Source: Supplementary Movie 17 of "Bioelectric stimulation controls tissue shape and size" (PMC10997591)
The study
The authors apply direct-current electric fields to hollow 3D epithelial tissues grown in hydrogel inside a perfused stimulation chamber, film them live, and ask how the field affects the tissues. Most of the work uses MDCK kidney cysts.

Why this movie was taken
It tests a second, more complex tissue, an organoid grown from mouse intestinal stem cells in Matrigel. No drug is mentioned for this movie. Single panel, 20x transmitted light, no fluorescent marker. The paper calls the high-curvature tips of the organoid lobes crypts and the hollow interior the lumen, which can contain dead cells and debris. Medium current (1.1 mA/mm², about 7.5 V/cm). The printed label gives field state: "Field OFF" or "Field -->" (arrow to the right; anode on the left in the paper's figures). Stated schedule: 30 min off, 2 h 30 min on, 1 h off; however, the last frame, at 240 min, is still labelled "Field -->", so the switch-off time is unsure. 1 min per frame, clock 0 to 240 min. Scale bar 100 µm.

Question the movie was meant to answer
Does the organoid's size, outline or interior change during the recording, and if so where, and when relative to the field label?

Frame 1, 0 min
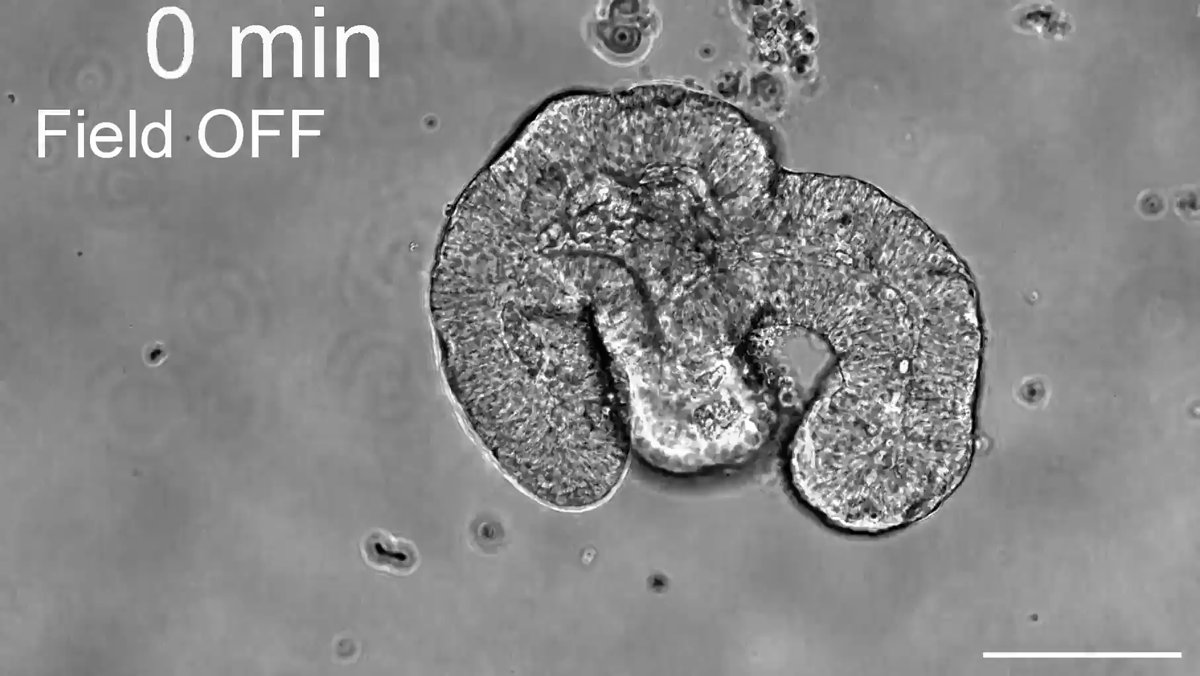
This organoid is a single folded sheet of mouse intestinal epithelium enclosing a lumen. In such organoids the cells' basal sides generally face the Matrigel and their apical sides face inward. Stem cells and Paneth cells usually sit in the crypts, with absorptive and secretory cells between them, and dying cells are shed into the lumen. None of these cell types is marked here. Tight junctions seal the sheet, so lumen volume depends on transport: in intestinal epithelium, Na⁺/K⁺-ATPase and basolateral NKCC1 power chloride exit through apical CFTR, and water follows, while sodium absorption works the other way. Actomyosin tension and the matrix resist the resulting pressure. The experiment asks whether an imposed current disturbs this balance, and whether any response differs between the sides facing anode and cathode.

Before stimulation, the organoid looks intact and little inflated. Three blunt lobes, probably crypts, join a common body, and fine striations running perpendicular to the outer edge suggest tall, tightly packed columnar cells. The lumen appears to be narrow, with dark, curved clefts and granular material, probably shed cells, in the centre. The clear pocket between the middle and anode-distant lobes is probably gel outside the epithelium, enclosed by the fold, rather than lumen.

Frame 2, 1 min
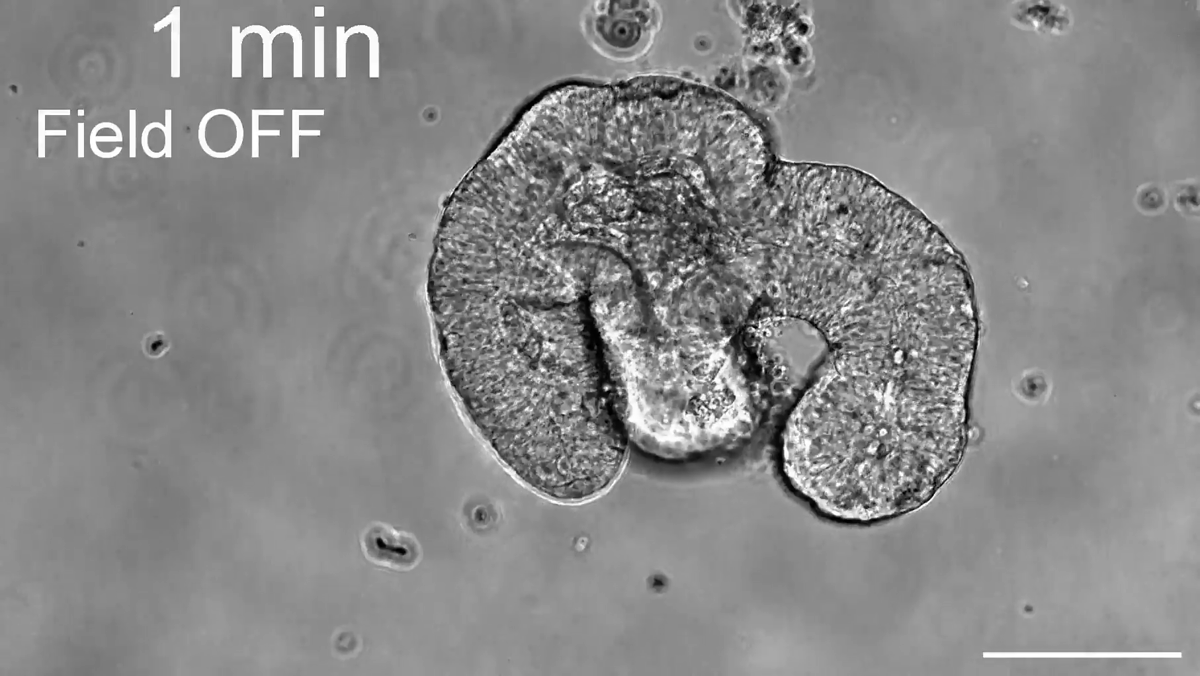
The organoid holds its size and shape over this minute without a field. The whole epithelium shifts by a few micrometres, but its overall width and height stay the same. The three lobes, the clefts between them and the gel pocket also keep their arrangement, so neither net fluid secretion nor tissue contraction is detectable.

The tip of the middle lobe appears to retract slightly more than its neighbours, and the texture inside the lobes and central lumen looks different. Particles in the surrounding gel also shift, by unequal amounts, so a small change in position and focal plane is the likelier explanation than cells rearranging. The granular cluster in the middle lobe, probably shed cells, persists.

One minute is short for ion-driven water transport to change lumen volume visibly, so this interval mainly shows how much apparent movement occurs without stimulation. A later response should exceed it and change the organoid's shape, not just its position.

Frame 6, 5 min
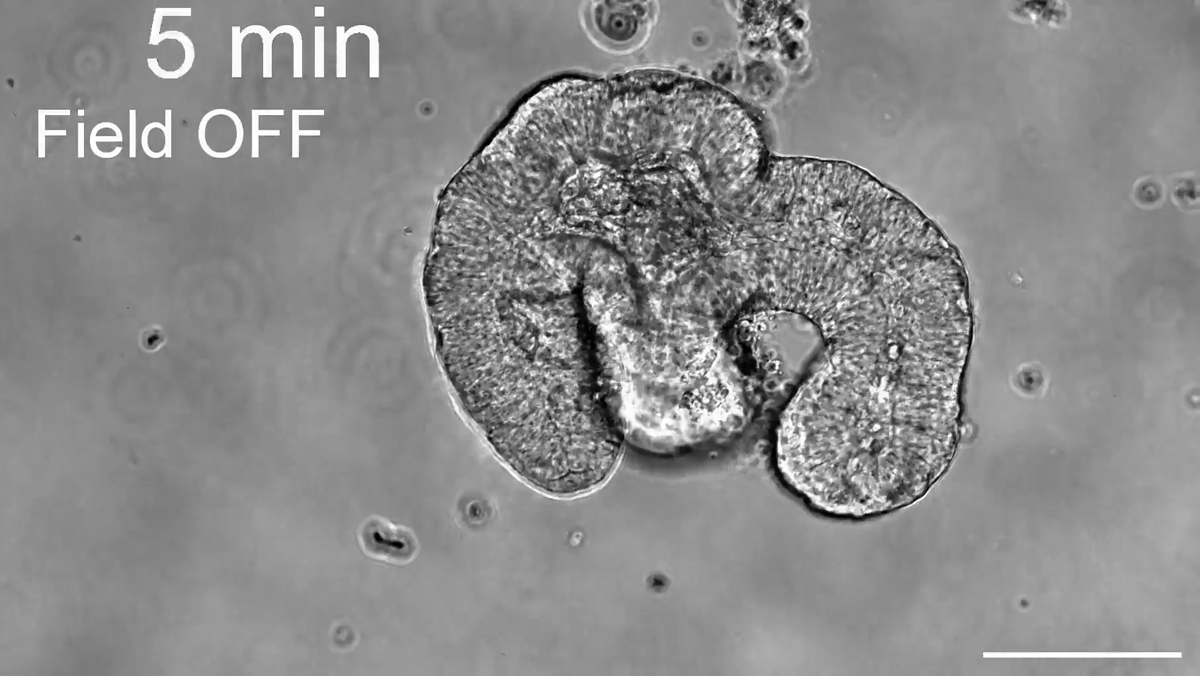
The unstimulated epithelium is holding its volume and form, with no sign that fluid secretion and absorption are out of balance enough to inflate or collapse the lumen. The organoid moves a few micrometres further in the same direction as most particles in the surrounding gel, while its width and height change by about 1% or less, so the gel is probably carrying it or the stage is drifting.

The middle lobe's tip now moves along with its neighbours, so the slight retraction seen earlier has not continued and was probably not active contraction. Its granular cluster, probably shed cells, stays in place, and the dark clefts in the central lumen neither widen nor close. The columnar striations near the outer edge look crisper and the junction beside the gel pocket shifts slightly, but a small focus change could explain both.

Five minutes without a field thus gives a steady shape baseline, though too short to exclude slow growth or swelling.

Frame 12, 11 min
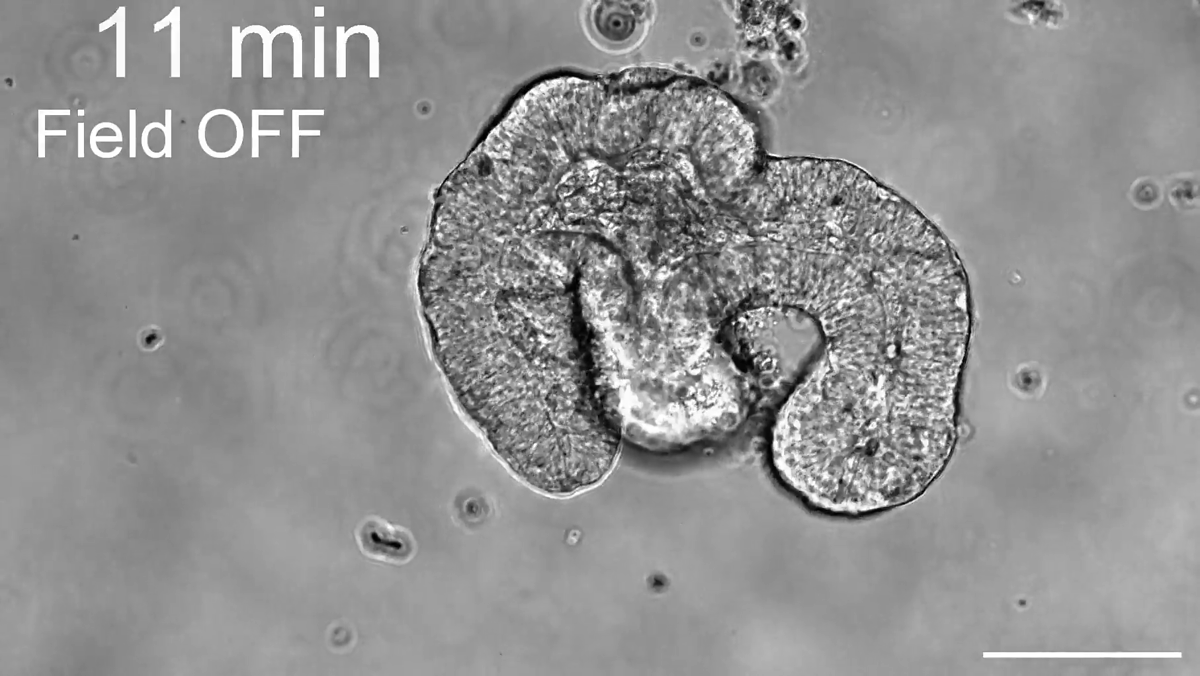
The unstimulated epithelium still shows no net swelling or collapse after 11 minutes. Its width stays within about 1% of the 5-minute value, the three lobes and the gel pocket keep their form, and most of the small displacement is shared with particles in the gel.

What changes is mainly which depth of the organoid is visible. A fine seam now runs from the central lumen into the anode-distant lobe, roughly in line with a second faint line along that lobe's midline. The seam probably marks apical surfaces lying almost face to face, so the lumen would extend into this crypt as a slit holding little fluid. It emerges around 8 minutes as the texture changes across the whole tissue and the middle lobe's granular cluster becomes less distinct, which favours a focus shift over newly formed lumen or cleared debris. If fluid later accumulates, this slit should open and push its two walls apart.

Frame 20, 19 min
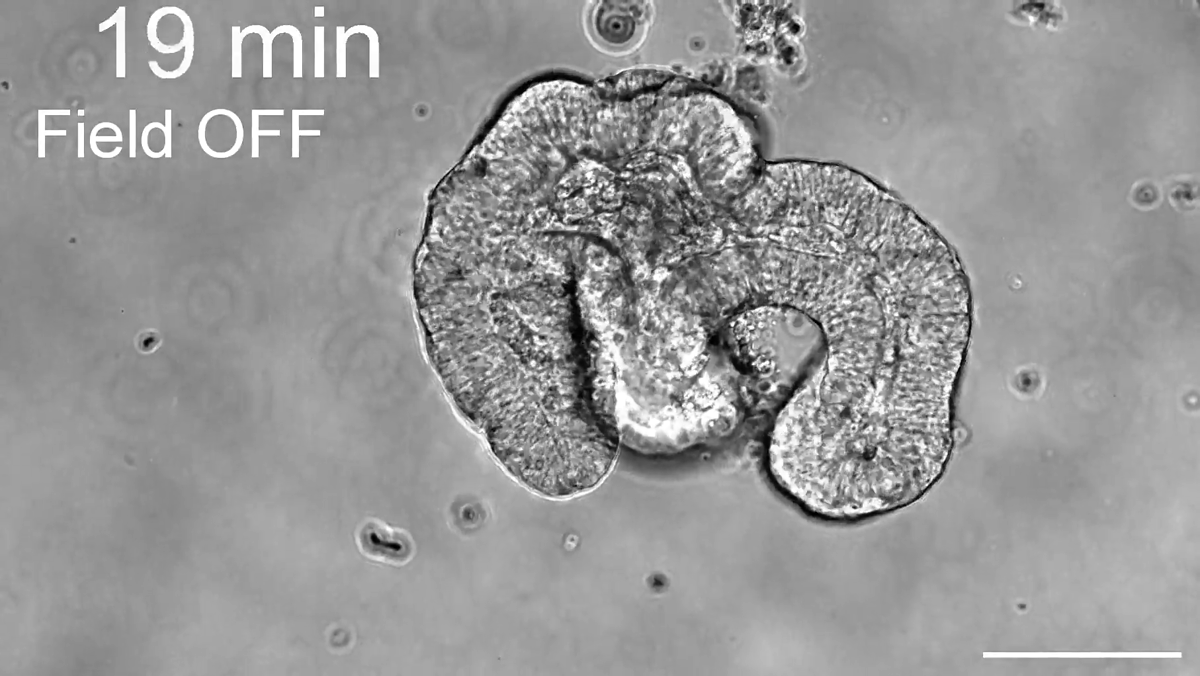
The unstimulated epithelium still keeps its fluid balance: its width grows by less than about 1%, and the lobes, clefts and gel pocket keep their form. The edge nearest the anode moves outward by 2-3 µm, about 2 µm more than most gel particles, which is too little to be clear evidence of swelling.

The seam joining the central lumen to the anode-distant crypt persists and looks crisper, as does the midline of that lobe, with columnar striations running up to it from both sides. This supports the earlier reading of two apical surfaces lying close together around a slit-like lumen. The slit's walls do not clearly separate, and striations sharpen elsewhere too, so focus probably accounts for most of the added definition.

A small round body sits against this lobe's outer edge, as it has since the recording began, beside a slightly flatter outline. It could be a cell, a bleb or debris, and is too local to indicate lumen inflation.

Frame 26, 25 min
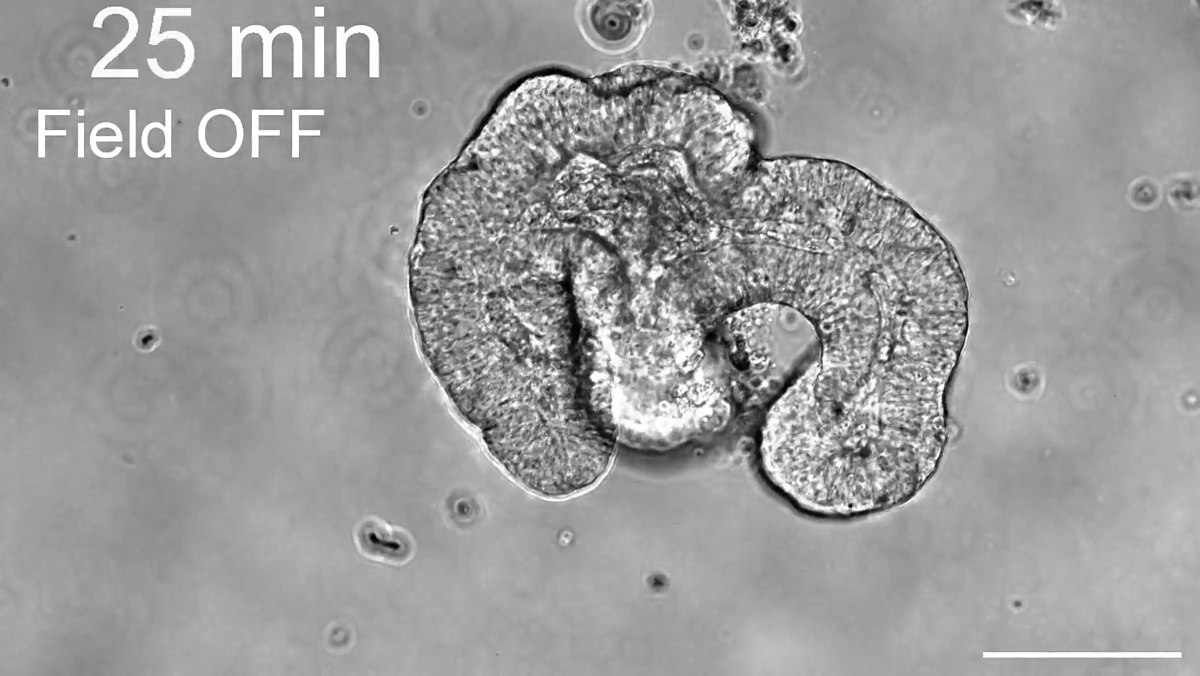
The unstimulated epithelium keeps its lumen closed, but its outline is creeping outward slowly. Over these six minutes width and height stay within about 1%. Since 5 minutes, however, the edge nearest the anode has advanced 3-5 µm more than the surrounding gel and the organoid has widened by roughly 1-2%. Part of this is carriage, since gel particles drift 1-2 µm the same way; the rest could be slow growth, spreading or repositioning of the tissue.

The central lumen stays folded, and the slit running into the anode-distant crypt does not open, so fluid is not visibly collecting there. That crypt's tip edges about 3 µm toward the middle lobe relative to the gel, continuing a slow inward swing that began without any current. The middle lobe looks brighter and the columnar texture finer toward the anode-facing side, which fits slow refocusing. The small round body on the anode-distant lobe stays attached and has neither grown nor spread, so it gives no sign of local tissue damage.

With the field due at about 30 minutes, outward creep of the outline alone would not mark a response. An opening lumen, or a clear change in these rates, would be a better sign.

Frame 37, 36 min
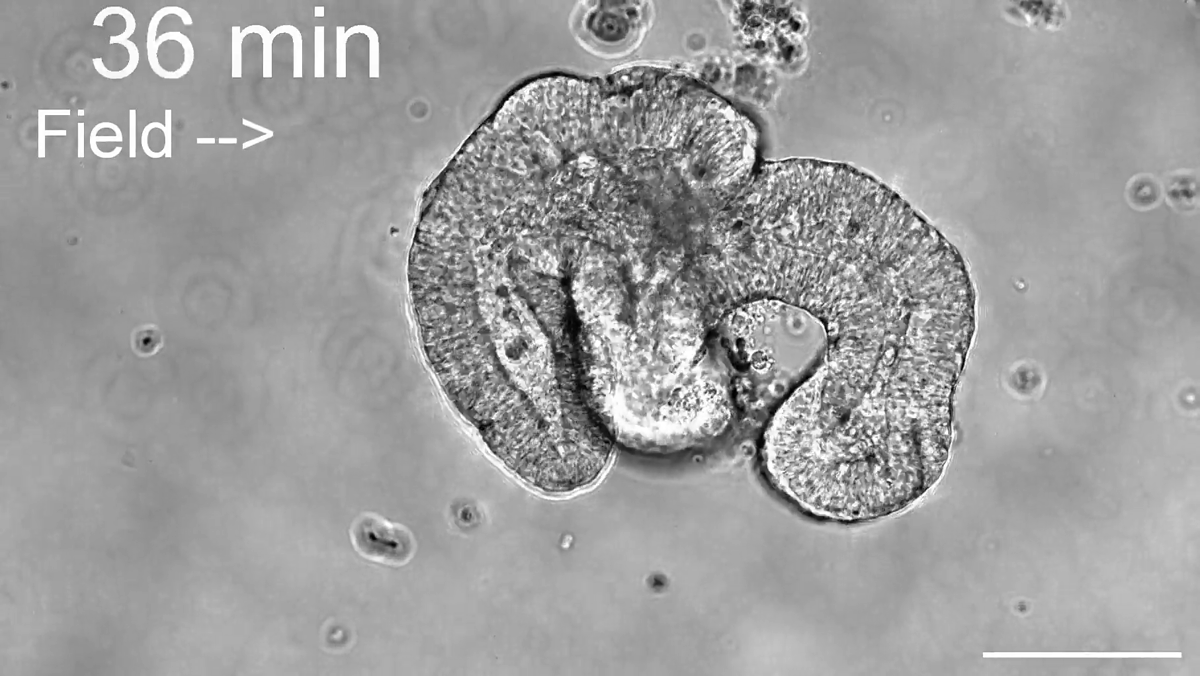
The lumen is probably beginning to take up fluid, a few minutes after the field came on at 30 minutes. The folded central clefts give way by 32 minutes to a smoother, darker patch. By 34 minutes a spindle-shaped cavity has appeared along the anode-facing lobe, and by 36 minutes it shows clear walls, with round bodies inside that are probably shed cells. In a second organoid that this study filmed on the same schedule, a crypt on the anode side also opened within minutes of the field label changing.

The outline hardly responds. Overall width grows by only about 1%, the upper edge of the anode-distant lobe advances about 4 µm and the anode-facing edge does not advance, so the cavity is opening mainly by parting apposed apical surfaces.

Current crossing the sealed epithelium could load ions into the lumen, drawing water after them, but the movie cannot show this. Gel particles across the field change focus between 31 and 33 minutes, so a shifted optical section contributes to how suddenly the cavity appears. The seam entering the anode-distant crypt fades rather than opening, as it should have if fluid were collecting there.

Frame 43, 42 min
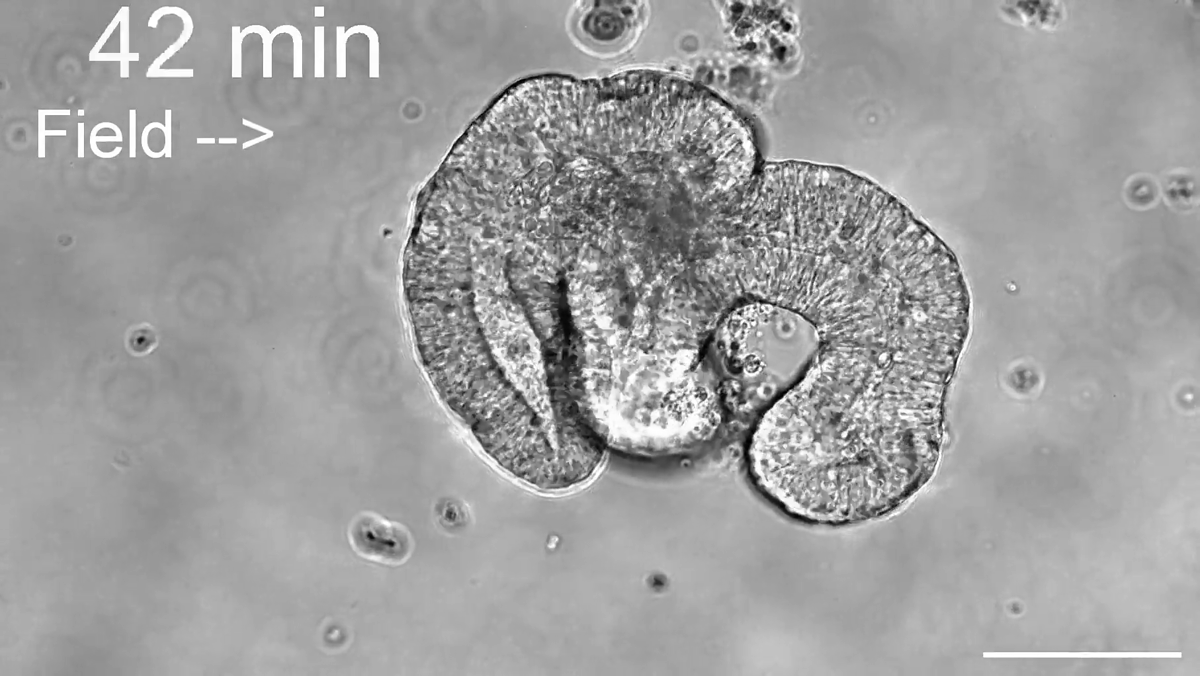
The epithelium is holding the early cavity rather than inflating quickly, so any field-driven fluid gain is slow over these six minutes. The organoid's overall width stays the same, and most of its roughly 3 µm shift toward the anode is shared with gel particles. In the anode-facing lobe, the cavity's walls become smoother and sharper while its width barely changes. The round bodies inside, probably shed cells, fade gradually, so they may have moved or left the focal plane.

The anode-distant lobe does change locally: its inner edge advances toward the middle lobe by about 3-4 µm more than its outer edge moves, narrowing the mouth of the gel pocket. This could be slight swelling or inward bending of that crypt, though no open lumen is visible there. A fine line reappears at its base from about 38 minutes, so the seam's earlier fading was probably a focus effect rather than its loss.

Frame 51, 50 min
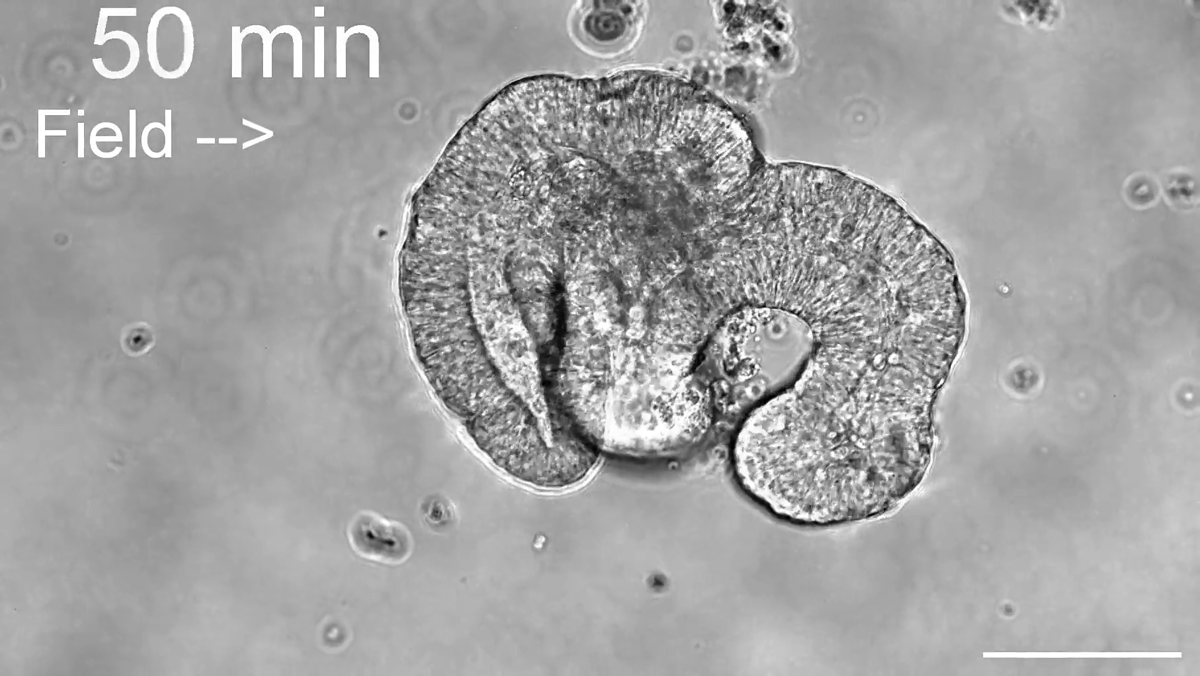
The epithelium still isn't visibly inflating after 20 minutes of field: the organoid's overall width is unchanged, and the cavity in the anode-facing lobe does not widen. A small arched outline becomes clearer beside that cavity from about 46 minutes, probably another fold of the apical surface, although a focus shift could reveal it too.

The clearest change is again in the anode-distant crypt. Its inner edge and tip advance gradually by about 8 µm toward the middle lobe, while its outer edge moves only about 3 µm the same way. The epithelium roofing the gel pocket also descends by 4-5 µm while the outer contour above it barely moves. The pocket is therefore being encroached on by its own walls, which fits slow tissue thickening or inward bending of the crypt, perhaps with slight hidden fluid gain. No open lumen appears there. Gel particles shift unequally, by up to about 7 µm, so some of this could be gel deformation.

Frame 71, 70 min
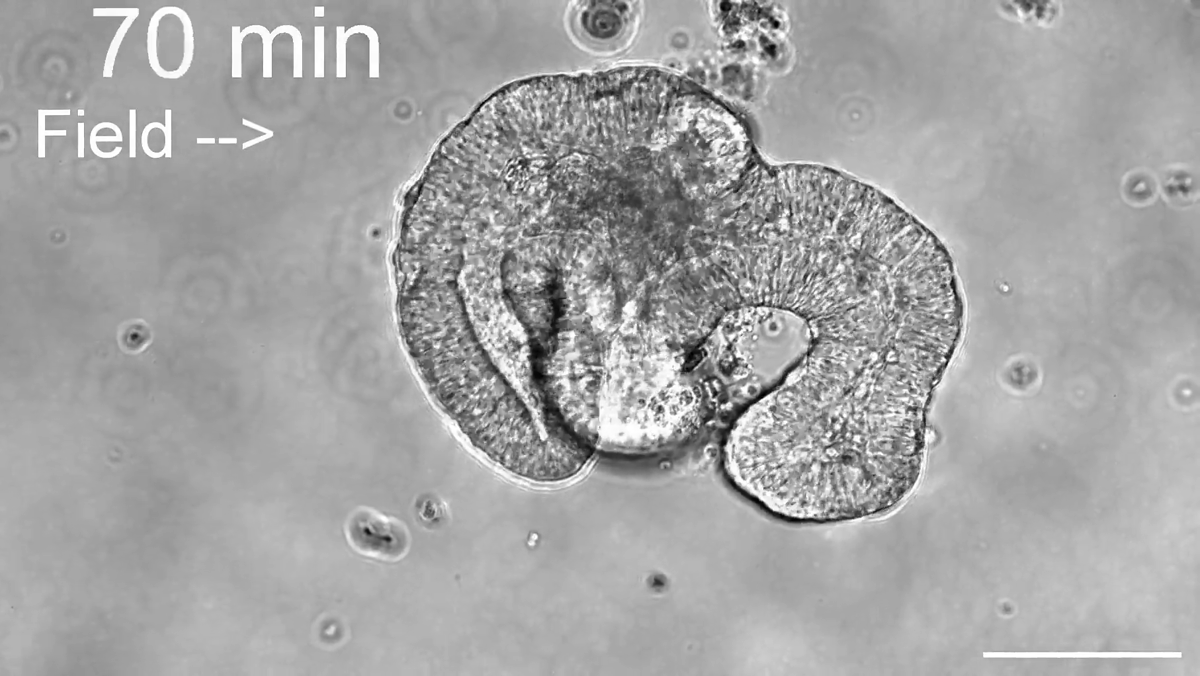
The epithelium now appears to be gaining a little luminal room inside the anode-facing lobe, without enlarging the whole organoid. The upper part of its cavity changes from a long taper to a blunter pocket and widens by roughly 5 µm, gradually and most clearly after 60 minutes. Its outer wall moves outward more than the basal edge does, so the columnar layer looks slightly thinner there. Slow fluid accumulation could flatten these cells, but a changing optical section through a sloping wall could look similar.

Overall width stays within about 1%, and most of the organoid's movement follows the gel. The anode-distant crypt tip still edges inward by a few micrometres, but the gel pocket's roof no longer descends, so the earlier encroachment has largely stalled.

From about 60 minutes, small bumps appear on the upper anode-facing basal edge. They could be blebs, bulging cells or attached debris; the sheet remains continuous, with no visible rupture.

